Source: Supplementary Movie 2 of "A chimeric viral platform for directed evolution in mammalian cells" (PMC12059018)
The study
The authors build a virus-like-vesicle system for evolving proteins inside mammalian cells. One target is Nb139, a nanobody that binds p53, which they test in original and evolved forms as a live-cell biosensor for p53 during the DNA damage response.

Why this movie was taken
It shows the parental (unevolved) Nb139 fused to eGFP, without a nuclear localization signal, in living cells treated with the DNA-damaging drug cisplatin. Companion movies show turboGFP alone and an evolved variant. Green is the Nb139-eGFP biosensor; nuclei are labeled with mCherry, described as red but apparently shown in grey in this file. Single panel, Opera Phenix high-content imaging. The methods give live tracking over 24 h at about 11 min intervals; this file has 110 frames, with no printed clock or scale bar. The time of cisplatin addition relative to the first frame is not stated. The cell line is not named for this movie; probably BHK-21 (hamster), the paper's main line.

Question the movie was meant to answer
Where in the cell is the parental Nb139-eGFP signal during cisplatin treatment, and does its distribution relative to the nucleus change over time?

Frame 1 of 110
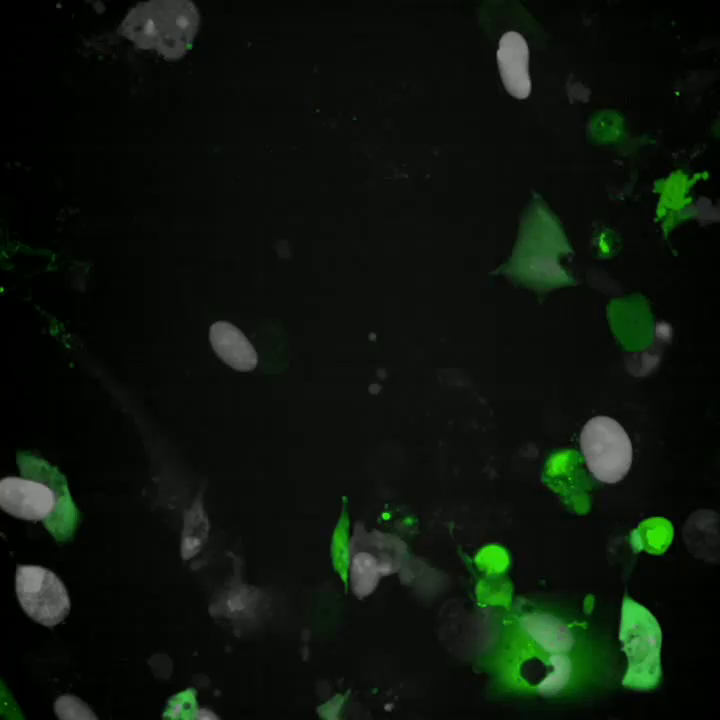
Cells here carry two reporters: mCherry marks nuclei, and Nb139-eGFP is a p53-binding nanobody fused to a fluorophore. At roughly 40 kDa and without a localization signal, the fusion is small enough to leak slowly through nuclear pores, so its distribution should depend on diffusion and on what it binds. In unstressed cells, MDM2 normally keeps p53 scarce by driving its degradation. Cisplatin crosslinks DNA, and the resulting checkpoint signalling stabilizes p53, which accumulates in the nucleus. A nanobody that binds well inside the cell could then be retained there; the movie asks whether the parental version is.

At the start, expression is very uneven. Several smooth mCherry-positive nuclei have little or no biosensor around them, while a spread, triangular cell is filled by it out to its tips, with no sharply brighter nucleus. In the large cell beside a dark cavity, Nb139-eGFP is abundant in cytoplasm and reaches a similar level over two touching nuclei, so it probably enters both compartments. The nuclei look pale because the merged image shows whichever marker is stronger, not because they lack biosensor. The population is already sparse and stressed: compact, rounded bright cells and fragmented bodies lie among intact ones. Cisplatin, vector or expression toxicity could each contribute, and one frame cannot separate them.

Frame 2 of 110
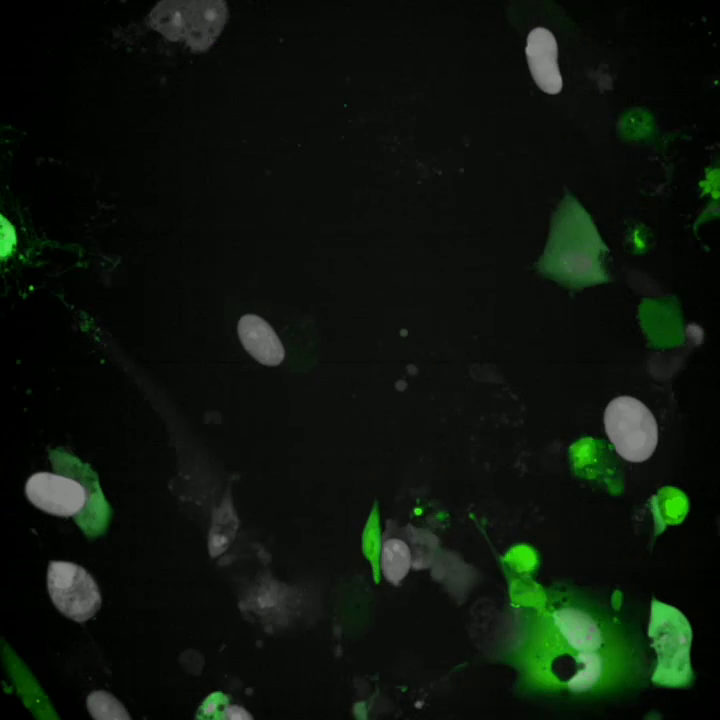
Cells stay mechanically active over this interval, but the biosensor shows no clear shift toward nuclei. Relative to neighbours that merely moved with the field, the bright rounded cell near the lower edge has drawn away from the pale polygonal cell below it, and the thin strand that reached toward that cell has shortened into a tapered tail. Adhesion or actomyosin tension changing along the strand would probably explain this. The slender process by the other rounded cell is longer and straighter, and the triangular cell has filled the notch in its edge, so its cortex is still remodelling.

In the large cell beside the cavity, the upper nucleus is now better defined and carries small patches poorer in biosensor, probably nucleoli. Some Nb139-eGFP may therefore be inside that nucleus, though overlying cytoplasm could contribute. Similar patches were already faintly visible, so this is not evidence of recruitment by p53. About eleven minutes is also short for p53 to accumulate.

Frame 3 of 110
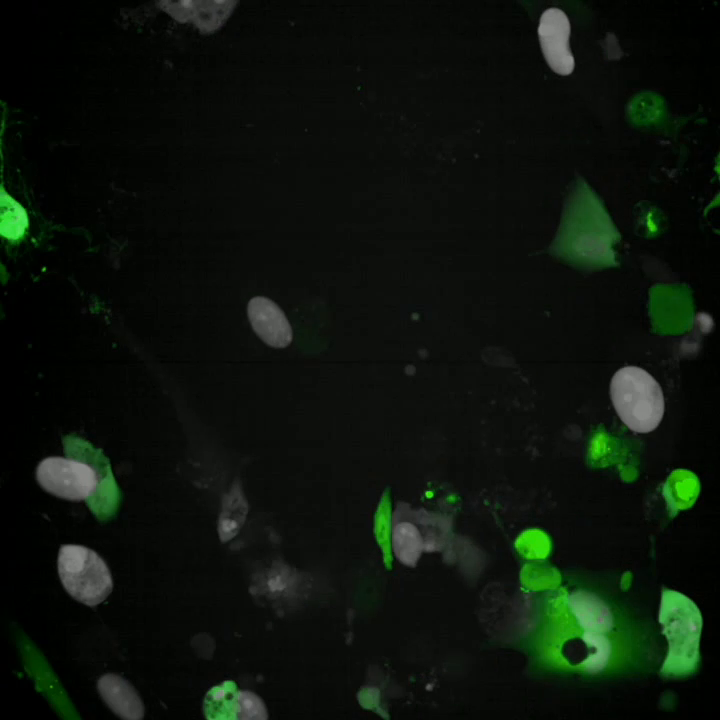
The stressed, strongly expressing cells are losing their spread shape, while the biosensor still does not redistribute toward nuclei. Just above the large cell with the cavity, an irregular cell tucked under a bright round one has pulled in to a smooth, compact oval, and the slender process running past the round cell has faded to a thin, beaded trace. Cortical contraction with loss of adhesion would probably do this, leaving a retraction fibre; early death is possible, but no chromatin change is visible to confirm it. The clumpy cell beside the large oval nucleus has broken up further, with a lobe rounding off like a bleb, which fits a dying cell.

The triangular cell's edge is notched again, so its earlier filling, and the process lengthening I noted, were transient. In the large cell, nucleolus-like patches persist and surrounding cytoplasm stays bright, giving no sign of p53-driven retention.

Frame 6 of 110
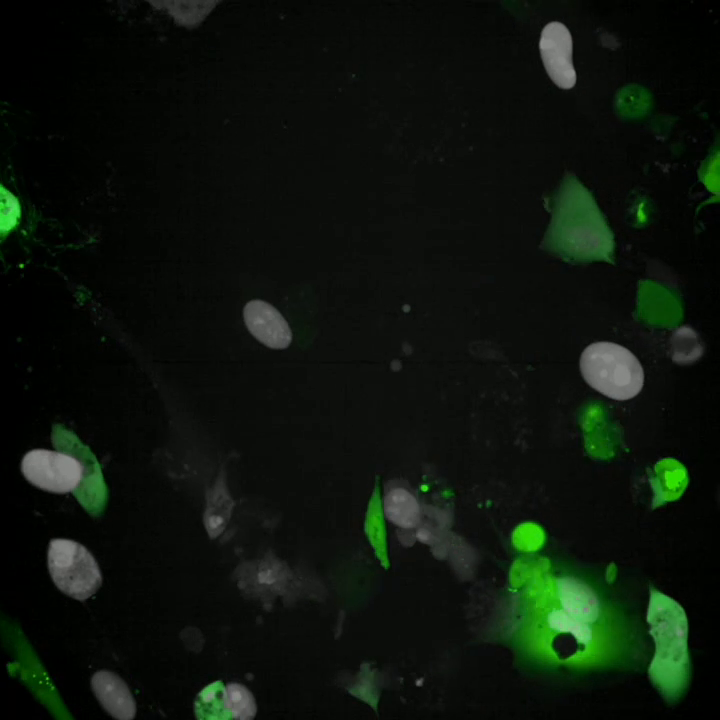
Living cells are still able to re-extend, so the earlier loss of spread shape is not a uniform slide toward death. The small teardrop-shaped cell at the lower edge flattens progressively into an angular cell with several points, while the pale polygonal cell and the cell beside the lower-left oval nucleus lengthen. Renewed adhesion and actin-driven protrusion probably pull them out. The compact oval under the round cell has become lobed again, and the clumpy cell's outlying lobe has been drawn back or turned out of view; my earlier reading of stable contraction and progressive break-up was too strong.

In the large cell, the lower nucleus slides off the cavity it had curved around. Within about one frame, it swings from beside the cavity to above it, still touching the upper nucleus, and its freed end forms a blunt lobe. The cavity was probably holding it bent, and cytoskeletal force or movement of the cavity could release it. Nb139-eGFP remains strong throughout this cell, and the triangular cell still shows no clear nuclear enrichment, so retention by p53 is not evident.

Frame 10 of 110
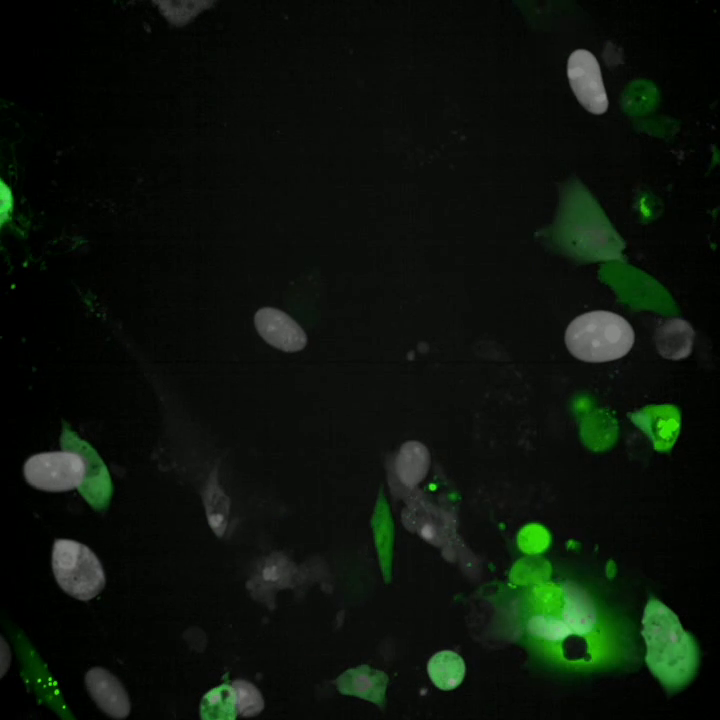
Cells that are still attached keep polarizing and spreading despite the stress, and this is the clearest activity here. The compact cell below the triangular one first sends a thin process toward it, then within about one frame elongates along that path and broadens at its tip. Actin-driven protrusion and new adhesion, followed by traction on the cell body, would probably do this. The teardrop cell has spread further, exposing a central mCherry-rich nucleus, while the clumpy cell rounds into a smooth sphere with a separate lobe, again suggesting damage.

A round double-labelled cell comes into focus nearby, probably a detached cell settling. In the spindle cell at the lower-left edge, Nb139-eGFP puncta become larger and more numerous; aggregation or vesicular uptake could explain them, though focus may contribute.

The large cell's lobed lower nucleus now looks smooth, so any deformation was temporary. No cell clearly gains nuclear biosensor, so p53 retention remains undetected.

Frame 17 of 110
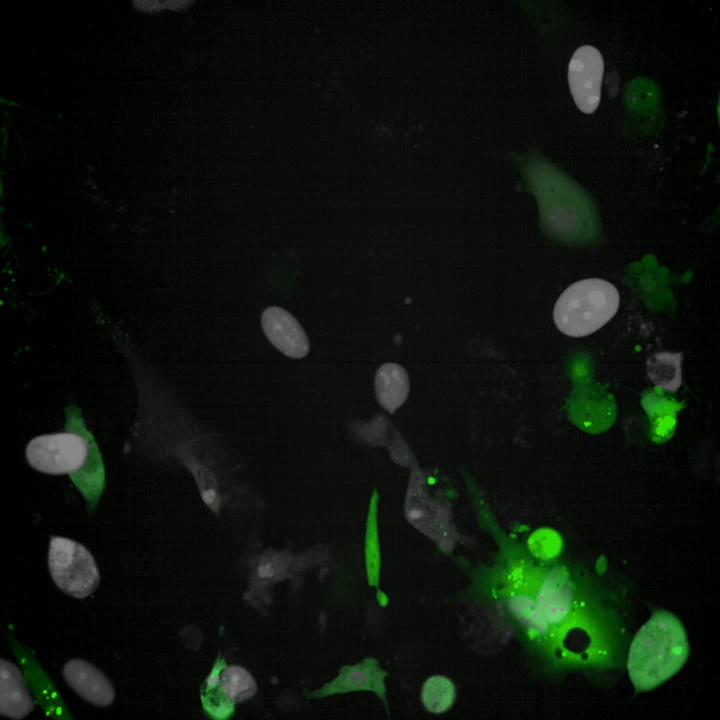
One of the cells that looked healthiest now appears to die, so active spreading did not mean it was escaping the stress. The cell that had extended toward the triangular cell loses that contact, stays smooth for a while, then within about one frame breaks into a cluster of round blebs. That abrupt change fits apoptotic contraction detaching membrane from cortex; cisplatin or expression toxicity could be responsible. Meanwhile, the triangular cell elongates and moves away. Its Nb139-eGFP has faded by about a third since the start while its mCherry held steady, so biosensor is probably being lost faster than it is made.

The slender spindle cell thins and gathers its lower tail into a bulb, probably retracting it. A smooth mCherry nucleus travels away from the weakly labelled body beside it, its trailing edge drawn to a point, suggesting a tether.

Around the large cell, a long process grows past the round cell and Nb139-eGFP puncta multiply, probably aggregates or vesicles; which overlapping cell owns them is unclear. The triangular and teardrop cells hold biosensor throughout nucleus and cytoplasm without clear nuclear enrichment, so p53-driven retention is still not apparent.

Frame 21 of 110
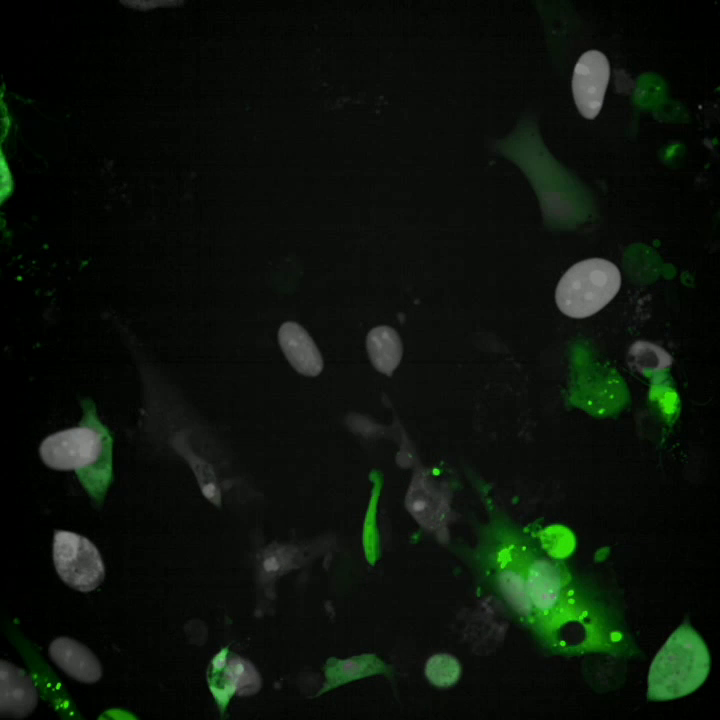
The large cell with the cavity is remodelling its edges and handling compact biosensor-rich material, while Nb139-eGFP still does not collect in its nuclei. Its long process briefly extends a knobbed tip past the round cell, then withdraws, and puncta beside the nuclei gather into a tighter cluster. Inward transport to lysosomes or an aggresome could do this. A bright body that lay over the neighbouring oval cell crosses to the large cell's corner as the oval cell moves away. The large cell may be drawing it in on thin membrane, though passive surface transfer is possible.

The spindle cell takes back its tail bulb, then shortens and bends. The blebbed cell consolidates into a rounded remnant with separate vesicles, supporting death. The rounded cell with a lobe, however, regains a broad, angular outline and more puncta, so its rounding did not mark irreversible damage. The triangular cell forks at its leading end without nuclear enrichment.

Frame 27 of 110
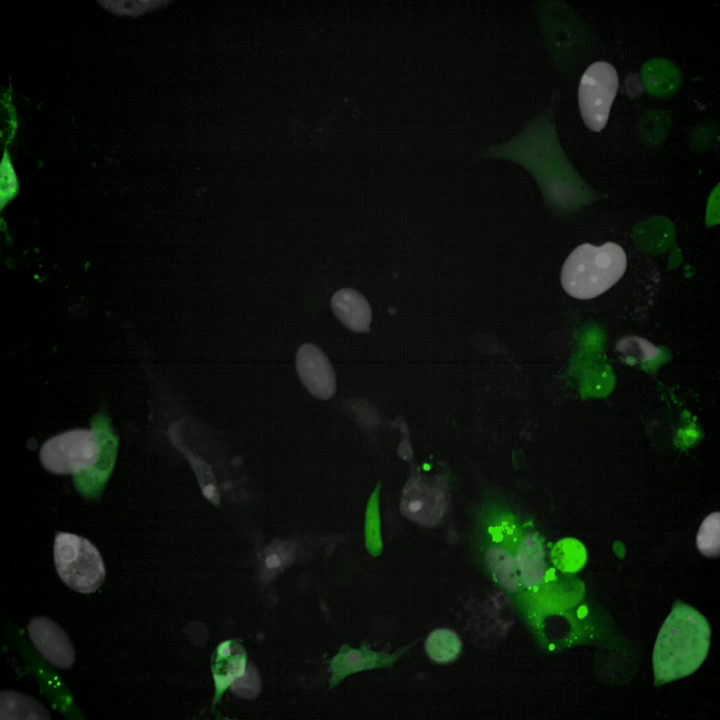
The large cell is pulling in its periphery and consolidating biosensor-rich material, while diffuse Nb139-eGFP stays shared between cytoplasm and nuclei. Its process fades and its far corner narrows as the compact body there moves inward. Puncta merge into coarser clumps around the nuclei, and a smooth, bright lobe emerges between them and the cavity. Clustering of aggregates or lysosomes could explain the clumps, and the lobe may be engulfed material or an overlapping cell. Away from the clumps, biosensor over the nuclei is about level with the surrounding cytoplasm and broken only by nucleolus-like gaps, as expected if it enters the nucleoplasm but is not retained there. Their paleness reflects overlaid mCherry.

The bright mass beside the crescent-shaped mCherry body pulls away over a few frames, leaving branched, beaded threads, probably retraction fibres, and then dims. The formerly angular, punctate cell nearby narrows into rounded lobes, so its recovery did not last.

Motility persists elsewhere: the triangular cell extends its fork into long arms without nuclear enrichment, and the teardrop cell grows a thin process. The large oval nucleus becomes notched, probably under local cytoskeletal force or pressure.

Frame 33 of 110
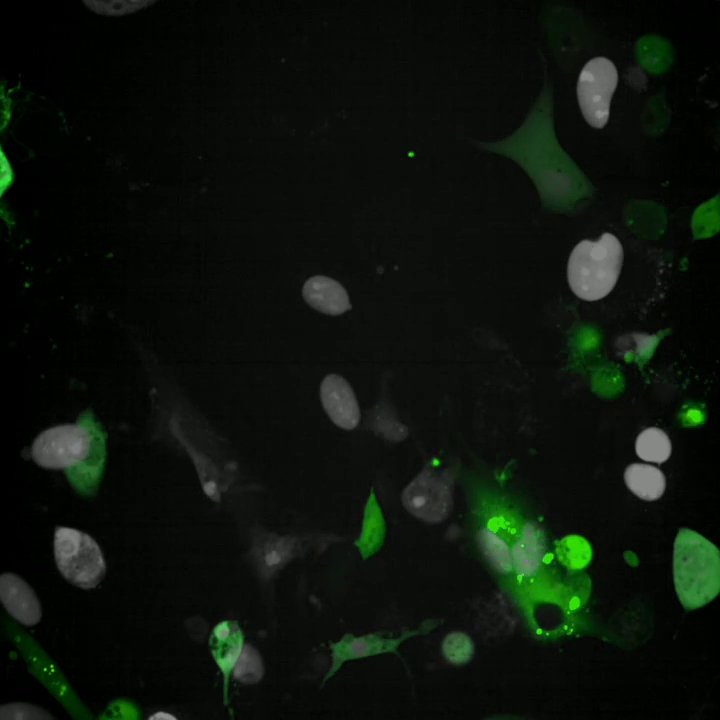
The cells divide further between survivors that keep moving and a few that collapse, and neither group concentrates Nb139-eGFP in its nuclei. The triangular cell draws out a long, thin upper arm, and its biosensor begins to recover while mCherry stays low, so production probably outpaces loss again. The teardrop cell sends out several branches, with at least as much biosensor over its nucleus as in its thin cytoplasm. Actin-driven protrusion probably powers both. The mass that had left retraction fibres compacts around a bright core as its threads break into scattered beads, so its earlier dimming was temporary; this fits late cell death. The narrowed, punctate cell nearby resolves into two rounded bodies.

Two bright mCherry nuclei without visible biosensor enter together, touching, then separate slightly. They could be sister nuclei or neighbouring cells, but no mitosis is visible.

The large cell regrows a faint process, and its smooth lobe shifts beside the cavity. Its perinuclear clumps persist, suggesting slowly cleared aggregates or lysosomes. Its nuclei still show no p53-driven retention, though p53 itself is not measured. The notched nucleus indents more deeply, consistent with continued local force.

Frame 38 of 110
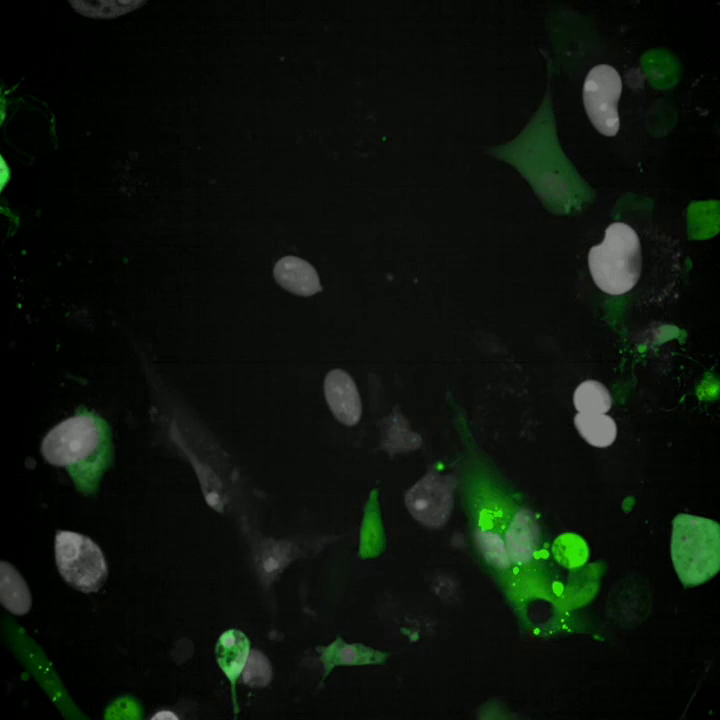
The paired mCherry nuclei are probably carried as a unit, perhaps in one binucleate cell: they close their gap, press together and travel away from the field edge without separating. Coupled neighbours remain possible because no cytoplasm is visible.

The round double-labelled cell beside the teardrop cell probably bursts. It is smooth and bright, then within about one frame only a faint, granular ghost remains, with nearly all of both markers gone. Sudden plasma-membrane failure would release them together. In the next frame, the teardrop cell abruptly shortens the arm reaching toward that site, leaving a biosensor-positive fragment where the tip had been. Traction probably tore the arm as its adhesions held.

The large cell repeatedly extends and withdraws a thin upper process, finally lengthening it, while perinuclear clumps persist. Its smooth lobe becomes angular and reaches outward, which favours an overlapping cell over engulfed material. The compacted mass frays into branched threads again, so that compaction was not final. The notched nucleus now has its indentation on another side, suggesting rotation or shifting force.

The triangular cell's biosensor keeps rising evenly, and neither it nor the teardrop cell concentrates Nb139-eGFP in its nucleus, so p53-driven retention remains undetected.

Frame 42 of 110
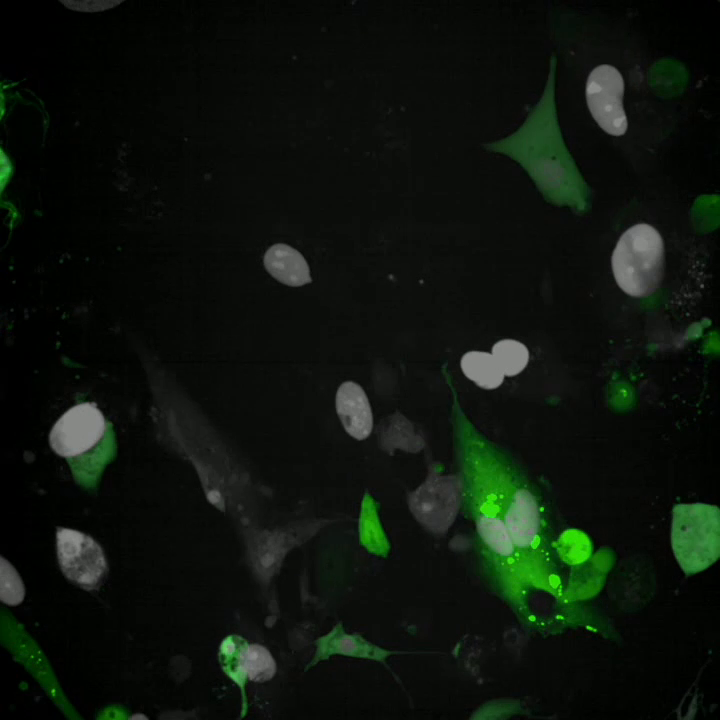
The surviving cells keep migrating and remodelling, with Nb139-eGFP spread through cytoplasm and nuclei. The paired mCherry nuclei cross toward the large cell's upper process, swinging from a stacked to a nearly side-by-side arrangement without separating, while the leading nucleus becomes lobed. Moving and turning as one strengthens the binucleate reading, with cytoskeletal forces probably turning and deforming the nuclei.

The teardrop cell now shows a hair-thin process reaching the biosensor-positive fragment beside the vesicle-filled ghost of the burst cell. The fragment may have stayed tethered by a thread too faint to see, so my claim that the arm tore is uncertain; a new process could also have reached it. The notched nucleus gradually recovers a smooth oval outline, suggesting that the local load was released.

The large cell's process briefly ruffles, then narrows to a fine filament. Its clumps persist. The nuclei stand out through stronger mCherry, while diffuse biosensor over them is about level with nearby cytoplasm. The triangular cell also gains biosensor in both compartments without favouring the nucleus. More synthesis would do this, and so could antigen binding, which stabilizes some intracellular nanobodies (PMC6640688); p53-driven retention remains undetected.

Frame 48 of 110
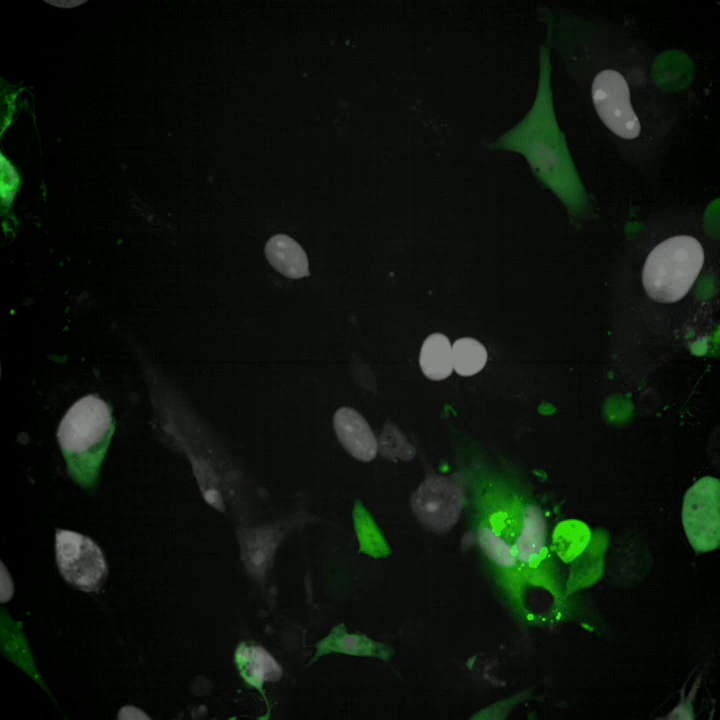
The large cell is withdrawing its upper process while its edge stays active. The filament pulls back within about one frame, leaving small biosensor-positive tags along its former path, probably tip membrane held by residual adhesions, and short ruffles come and go along the side. Its upper cytoplasm then dims while the perinuclear clumps stay bright, and clumps also enlarge by the lower end of the nuclei. Thinning or spreading could explain the dimming, though defocus may contribute. Its nuclei separate slightly, keeping about as much diffuse biosensor as the cytoplasm near them.

The teardrop cell loses its hair-thin process, but the biosensor-positive fragment stays beside the vesicle-filled body, consistent with a tether finally breaking or retracting. The paired mCherry nuclei rotate fully side by side and travel on together, and the lobed one becomes a smooth oval, so that deformation was elastic. The angular cell near the field edge rounds into an oval.

The triangular cell lengthens its upper arm until it touches a spread, dimly expressing neighbour with its own nucleolus-marked nucleus. Its biosensor continues to rise in nucleus and cytoplasm alike, so p53-driven retention remains undetected.

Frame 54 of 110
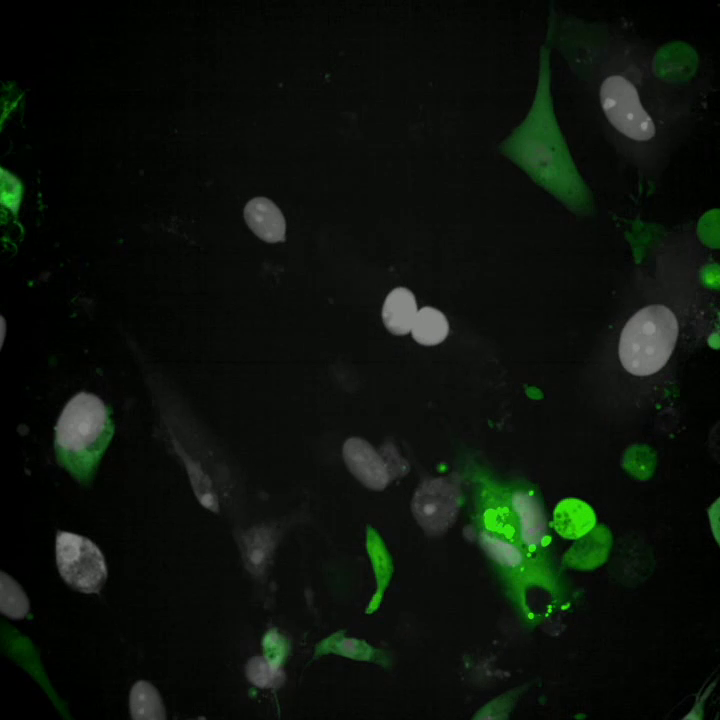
Cells here are still migrating and changing shape, with no shift of Nb139-eGFP into nuclei. The small elongated cell beside the large one sends a tail away from its body within about one frame, then stretches into a narrow, bent shape with a broadened tip, probably through protrusion and traction at a new adhesion.

The large oval nucleus travels steadily toward the large cell, with a faint mCherry haze around it, so its whole cell is probably migrating. Above it, a small biosensor-positive body spreads into a branched, star-like form; it could be a surviving small cell or an adherent fragment. By contrast, the dimmer angular cell beside the cavity rounds up, suggesting reduced adhesion.

In the large cell, the nuclei separate further as coarse biosensor clumps gather into one dominant mass between and beside them, perhaps because cytoskeletal forces rearrange this crowded region. Diffuse biosensor in both nuclei remains close to that in surrounding cytoplasm. The triangular cell pulls in its side arm and broadens, again without nuclear enrichment, so p53-driven retention remains undetected.

